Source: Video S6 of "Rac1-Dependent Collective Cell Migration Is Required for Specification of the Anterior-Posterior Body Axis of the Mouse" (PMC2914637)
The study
The authors image the anterior visceral endoderm (AVE), a group of cells in the surface epithelium of the early mouse embryo already known to relocate from the distal tip, and test whether the small GTPase Rac1 has a role in this.

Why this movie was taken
It follows one AVE cell on the anterior surface of a cultured wild-type embryo dissected at e5.6, cropped from the longer recording of Video S1. Green is Hex-GFP, a transgene marking AVE cells. Frames are individual confocal sections, aligned on the centre of the tracked cell body, so its net displacement is largely removed. The two panels appear to be the same view: fluorescence alone (left) and with the tracked cell painted by hand (right, blue here). The caption calls it the pink cell of Video S1; the blue paint is not explained, but file order and duration fit Video S6. Frames are 10 min apart; the clock (h:min) runs 0:00 to 3:20. No scale bar.

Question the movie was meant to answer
How does the outline of a single AVE cell behave over time?

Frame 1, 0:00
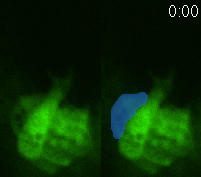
The embryo at this stage is a cup of epiblast and extraembryonic ectoderm wrapped in a single-layered epithelium, the visceral endoderm. AVE cells belong to that layer. In earlier work they move from the distal tip up the future anterior side, secreting inhibitors of Nodal and Wnt signalling that help place the head-tail axis. They must travel while remaining part of an epithelium, so either they crawl actively, perhaps with Rac1-driven actin protrusions, or neighbouring growth and rearrangement carry them. Hex-GFP fills AVE cells and so reveals their outlines; the surrounding endoderm is present but unlabelled or only weakly labelled. With displacement subtracted, this movie tests whether one cell's outline extends and retracts.

The AVE cells here form a close-packed cluster facing unlabelled territory, probably the proximal endoderm ahead of them. The tracked cell lies at the cluster's flank, weaker in Hex-GFP than its neighbour, and is compact and curved, with only a short, blunt lobe pressed along that neighbour. The neighbour is already polarised: its body tapers into a long process that forks faintly over the unlabelled region. That looks like a protrusion, although one frame cannot show whether it is advancing, and a single optical section could miss thin processes on the tracked cell.

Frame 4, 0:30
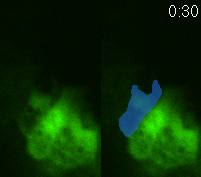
The tracked cell has become polarised, extending processes toward the unlabelled endoderm and reshaping them within 10 to 20 minutes. Its blunt lobe first reached farther along the brighter neighbour (0:10), then ran out as a thin process beyond that neighbour's front (0:20). By 0:30 the shoulder beside this process has grown a second prong, so the cell has a forked leading side while its flank stays against the neighbour. The first prong looks shorter at 0:30 in this section, but the full-depth view of the same embryo (Video S1) still shows it long, so it probably left the section rather than retracting.

Both prongs form on the same side, as expected of directed exploration rather than random ruffling. Passive pushing would not readily make so thin a process within 20 minutes. Branched actin assembly, perhaps driven by Rac1, is a likely motor, but Hex-GFP does not report actin. The neighbour goes the other way: its long fork gives way to a broad front with short spikes (0:20), and by 0:30 its brightest part is a compact body with only a blurred front, so it is probably withdrawing as the tracked cell extends.

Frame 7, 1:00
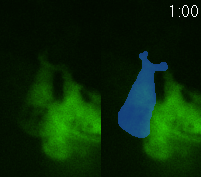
The tracked cell now commits to one main protrusion and keeps exploring from its tip. Between 0:30 and 0:40 the two prongs give way to a long, tapering process, which then persists through 1:00 as its shaft broadens; the cell is by then about 1.6 times its length at 0:00. Meanwhile the tip remodels from frame to frame: a small fork at 0:40 becomes a side branch toward the neighbouring cells at 0:50, longer by 1:00. A stable shaft with a restless tip suggests sustained front-rear polarity, probably with local actin assembly at the tip.

The first neighbour does the opposite. Its remaining front is a short stub at 0:40, and in the tracking of the same embryo (Video S1) its body is rounded and without a process by 1:00. The tapered process that rises beside the tracked cell from about 0:50 belongs to a second AVE cell, so leadership passes between cells while the direction is shared. By 1:00 a faint Hex-GFP bridge links this second cell's front to the tracked cell's around a dark gap, probably weakly labelled endoderm rather than a hole. The outline gives the bridge to the tracked cell as a side branch; contact is suggested but not proved. With the body centred, forward travel cannot be judged here.

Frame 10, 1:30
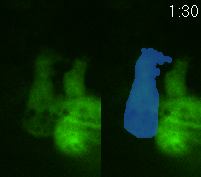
The tracked cell keeps its leading process for another half hour while continually rebuilding the end. By 1:10 the side branch of 1:00 is gone and the process has lengthened into several short fingers. At 1:20, when the cell is longest, nearly twice its length at 0:00, two prongs remain, one forward and one toward the second AVE cell. By 1:30 the forward prong has withdrawn and the shaft has widened to a blunt end, bent into a branch toward that cell. This turnover on a lasting shaft strengthens the case for active probing, probably by local actin assembly and disassembly, although faint tips could leave the section.

The second cell behaves similarly: its tip splays into two thin arms at 1:10, still carries a longer arm toward the tracked cell and a shorter one on the far side at 1:20, then ends in a thicker, blunter process. The bridge at 1:00 was therefore at most a brief contact. The first neighbour takes no part in this: it sits behind both fronts as a bright, rounded body. All three bodies stay close together, as expected of cells migrating within an epithelium. Dark, round spots in the tracked cell's rear are probably vacuoles, which are common in visceral endoderm.

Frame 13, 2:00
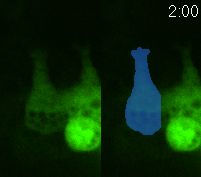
The tracked cell keeps its leading process but withdraws the branch toward the second AVE cell and slims the shaft, so probing continues without a change in overall direction. By 1:40 the branch is gone and a broad, blunt process leans toward that cell; by 1:50 it has straightened, narrowed and split into two faint prongs. At 2:00 these have given way to a small flared tip on a slender neck, with broad shoulders behind. Reach changes little, so the cell is remodelling its front rather than steadily lengthening it, perhaps by local actin turnover with contraction along the shaft. A focal shift could exaggerate the thinning.

The second cell also extends a thin process, bent away from the tracked cell at 1:40, and the two fronts separate. Contact repulsion is possible, but a third AVE cell may also be coming between them: Hex-GFP is continuous between the shoulders, and the tracking of the same embryo (Video S1) assigns that stretch to a small separate cell. The bright body behind them is the first neighbour, now round and without a process. The probable vacuoles stay in the rear. In this epithelium vacuoles lie apically [PMC6629654] and AVE projections arise basally [PMC4216468], so the arrangement may partly show the cell's tilt.

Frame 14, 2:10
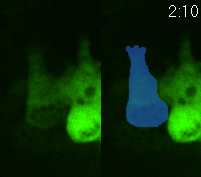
The tracked cell holds its leading process while rebuilding the tip and drawing its body closer behind it. The flared end of 2:00 now carries three short, faint prongs at nearly the same reach. The base of the process thickens as the rear edge moves toward the front, leaving the cell slightly shorter. This fits a crawling cell whose rear catches up with its front, perhaps through actomyosin contraction, but one ten-minute step could also reflect the section crossing the cell at a different depth. The fading of the rear vacuoles into a dim band favours some focal change.

The second AVE cell's front advances relative to the tracked cell's tip: its process reaches farther, and its vacuoles shift the same way. The rounded first neighbour, bright and without a process, moves along behind. The two process-bearing cells therefore share a direction but do not extend in step, as expected if each controls its own protrusion. The small third cell lies between their shoulders. The apparent widening of the tracked cell's rear is uncertain, because the hand-drawn border there crosses a dim zone already present at 2:00.

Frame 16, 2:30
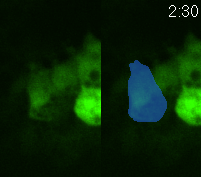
The tracked cell has pulled in the leading process that it held for about 100 minutes, the largest retraction so far. At 2:20 the three-pronged tip had resolved into a single thin process, reaching slightly farther and bending away from the second AVE cell over a broad shoulder. Ten minutes later only a short, two-bumped tip remains on a compact, pear-shaped body, about a quarter shorter. The process is also gone from the full-depth view of the same embryo (Video S1), so it retracted rather than leaving the section. The stub faces the same way, so polarity probably survives. Loss of tip adhesion followed by actomyosin contraction could do this. Hex-GFP brightens midway along the outer flank, consistent with cytoplasm gathering there.

The second cell also shortens its process to a broad, pointed front, so both cells retract together. The rounded first neighbour moves forward and away, opening a dim gap beside the tracked cell's rear. The third AVE cell now stands out between the two fronts as a rounded domain bounded by faint seams. A fine spike had risen in the notch in front of it at 2:20, so it may be starting to protrude as its neighbours withdraw.

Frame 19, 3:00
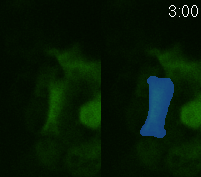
The tracked cell has lost its slender leading process without regrowing it, and its front is now blunt. By 2:40 the cell has shortened by about another sixth; its outer flank bows inward while the rear outer corner draws into a point. At 3:00 this section shows a narrow column flared at both ends, but that shape is misleading: the full-depth view of the same embryo (Video S1) still shows a broad, wedge-shaped body with its vacuolated region and pointed rear, and Hex-GFP dims in the neighbours too, so the section has shifted. The cell may be pausing.

Whether it is still protruding depends on a very faint domain along its outer front. In Video S1 this is outlined as a dim lobe of the tracked cell; here it is left out, and it could be another weakly labelled endoderm cell pressing on the hollow flank.

The cluster remains active. The third AVE cell, a rounded domain at 2:30, raises a short spike at 2:40, and by 3:00 its thin process reaches across the territory ahead of the tracked cell. It thus takes up a leading position as the tracked cell retracts. The bright, sharply bounded round cell behind them is the first neighbour, still without a process.

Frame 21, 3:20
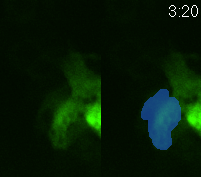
The tracked cell may be sending out a broad, weakly filled front instead of the earlier slender process. At 3:10 its outline fills out again as the section returns to the thicker, vacuolated body, and the outer front corner bears a short lobe; by 3:20 a wide shoulder covers the outer flank, with a blunt tip ahead and a narrower rear. A sheet-like protrusion driven by actin would fit, and Video S1 gives this cell the same dim lobe. But the lobe has little Hex-GFP and overlies the faint domain already present along the flank at 3:00, so it may be older than its outline here, or belong to another endoderm cell. The rear narrowing partly reflects leaving out a dim inner zone. The more reliable GFP-bright body does bend, its front leaning toward the bright rounded cell.

The third AVE cell, ahead, withdraws its thin sideways process into a broad front by 3:10, then tapers forward by 3:20.

Over the whole movie, repeated extension, branching and retraction favour active crawling over passive carriage. This movie does not test whether Rac1 drives this. In other work embryos lacking Rac1 fail to form such protrusions and their AVE does not migrate [PMC4216468].

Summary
AVE cells move within the visceral endoderm, a single-layered epithelium, and Hex-GFP shows their outlines against unlabelled or weakly labelled neighbours. The tracked cell started compact (0:00), sent out short prongs by 0:20–0:30, then committed to one tapering process from 0:40. By 1:00 it was about 1.6 times its starting length, and at 1:20 nearly twice. Until about 2:20 it kept this process pointing the same way while its tip forked, branched and withdrew, often between consecutive frames. By 2:30 the process had retracted and the cell was about a quarter shorter; the full-depth view of the same embryo (Video S1) confirms this. The cell then stayed blunt, looking columnar at 3:00 only because the section shifted, and ended with a broad, uncertain front (3:20). Three other AVE cells took different turns: the first neighbour lost its forked process by about 0:50 and rounded up, a second extended one from about 0:50 and shortened it by 2:30, and a third, lying between, protruded from about 2:40. Bodies mostly stayed close together. This fits active crawling within an epithelium, probably by local actin assembly and contraction, though neither actin nor Rac1 was imaged. Because the frames are centred on the cell, its travel cannot be judged here.

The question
The cell's outline is highly dynamic: it extends, branches, reshapes and retracts processes over tens of minutes. For most of the movie these point in one shared direction, but a slender leading process is not permanent. The movie answers the question clearly for this one cell in broad terms: 0:00, 1:00, 2:00 and 2:30 show compact, branched, long-necked and retracted states, all recognisable in the fluorescence alone. It answers only partly in detail, since single sections can miss thin processes (as at 0:30) or thick body (as at 3:00), and some hand-drawn borders cross dim zones, especially at 3:00–3:20. It cannot show that all AVE cells behave this way, that protrusions pull the cell forward, or that Rac1 drives them. In other work embryos lacking Rac1 form no such protrusions and their AVE does not migrate [PMC4216468].

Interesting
1. The shaft lasted about 100 minutes while its tip turned over within 10–20, then collapsed in one interval, as the second cell's process also shortened. Separate controls may stabilise the shaft and drive tip probing. Fairly sure of the pattern. Image membrane and F-actin in full stacks every minute, with acute Rac1 or myosin II inhibition.

2. A faint Hex-GFP bridge joined the tracked and second cells' fronts at 1:00; the branch was gone by 1:10, pointed that way again at 1:20–1:30, and the fronts later diverged. Cells may sense each other through protrusions. Low confidence, as overlap could mimic contact. Label adjacent cells mosaically in different colours and compare protrusion direction after contact with non-contact controls.

3. Dark spots, probably vacuoles, line up in the tracked cell's rear at 2:00, also in the full-depth view. Organelles may polarise along the migration axis, or the cell may simply be seen at a tilt, since vacuoles lie apically [PMC6629654] and AVE projections arise basally [PMC4216468]. Low to moderate confidence. Image an endocytic tracer with an apical marker in three dimensions, and compare migrating with stationary endoderm.

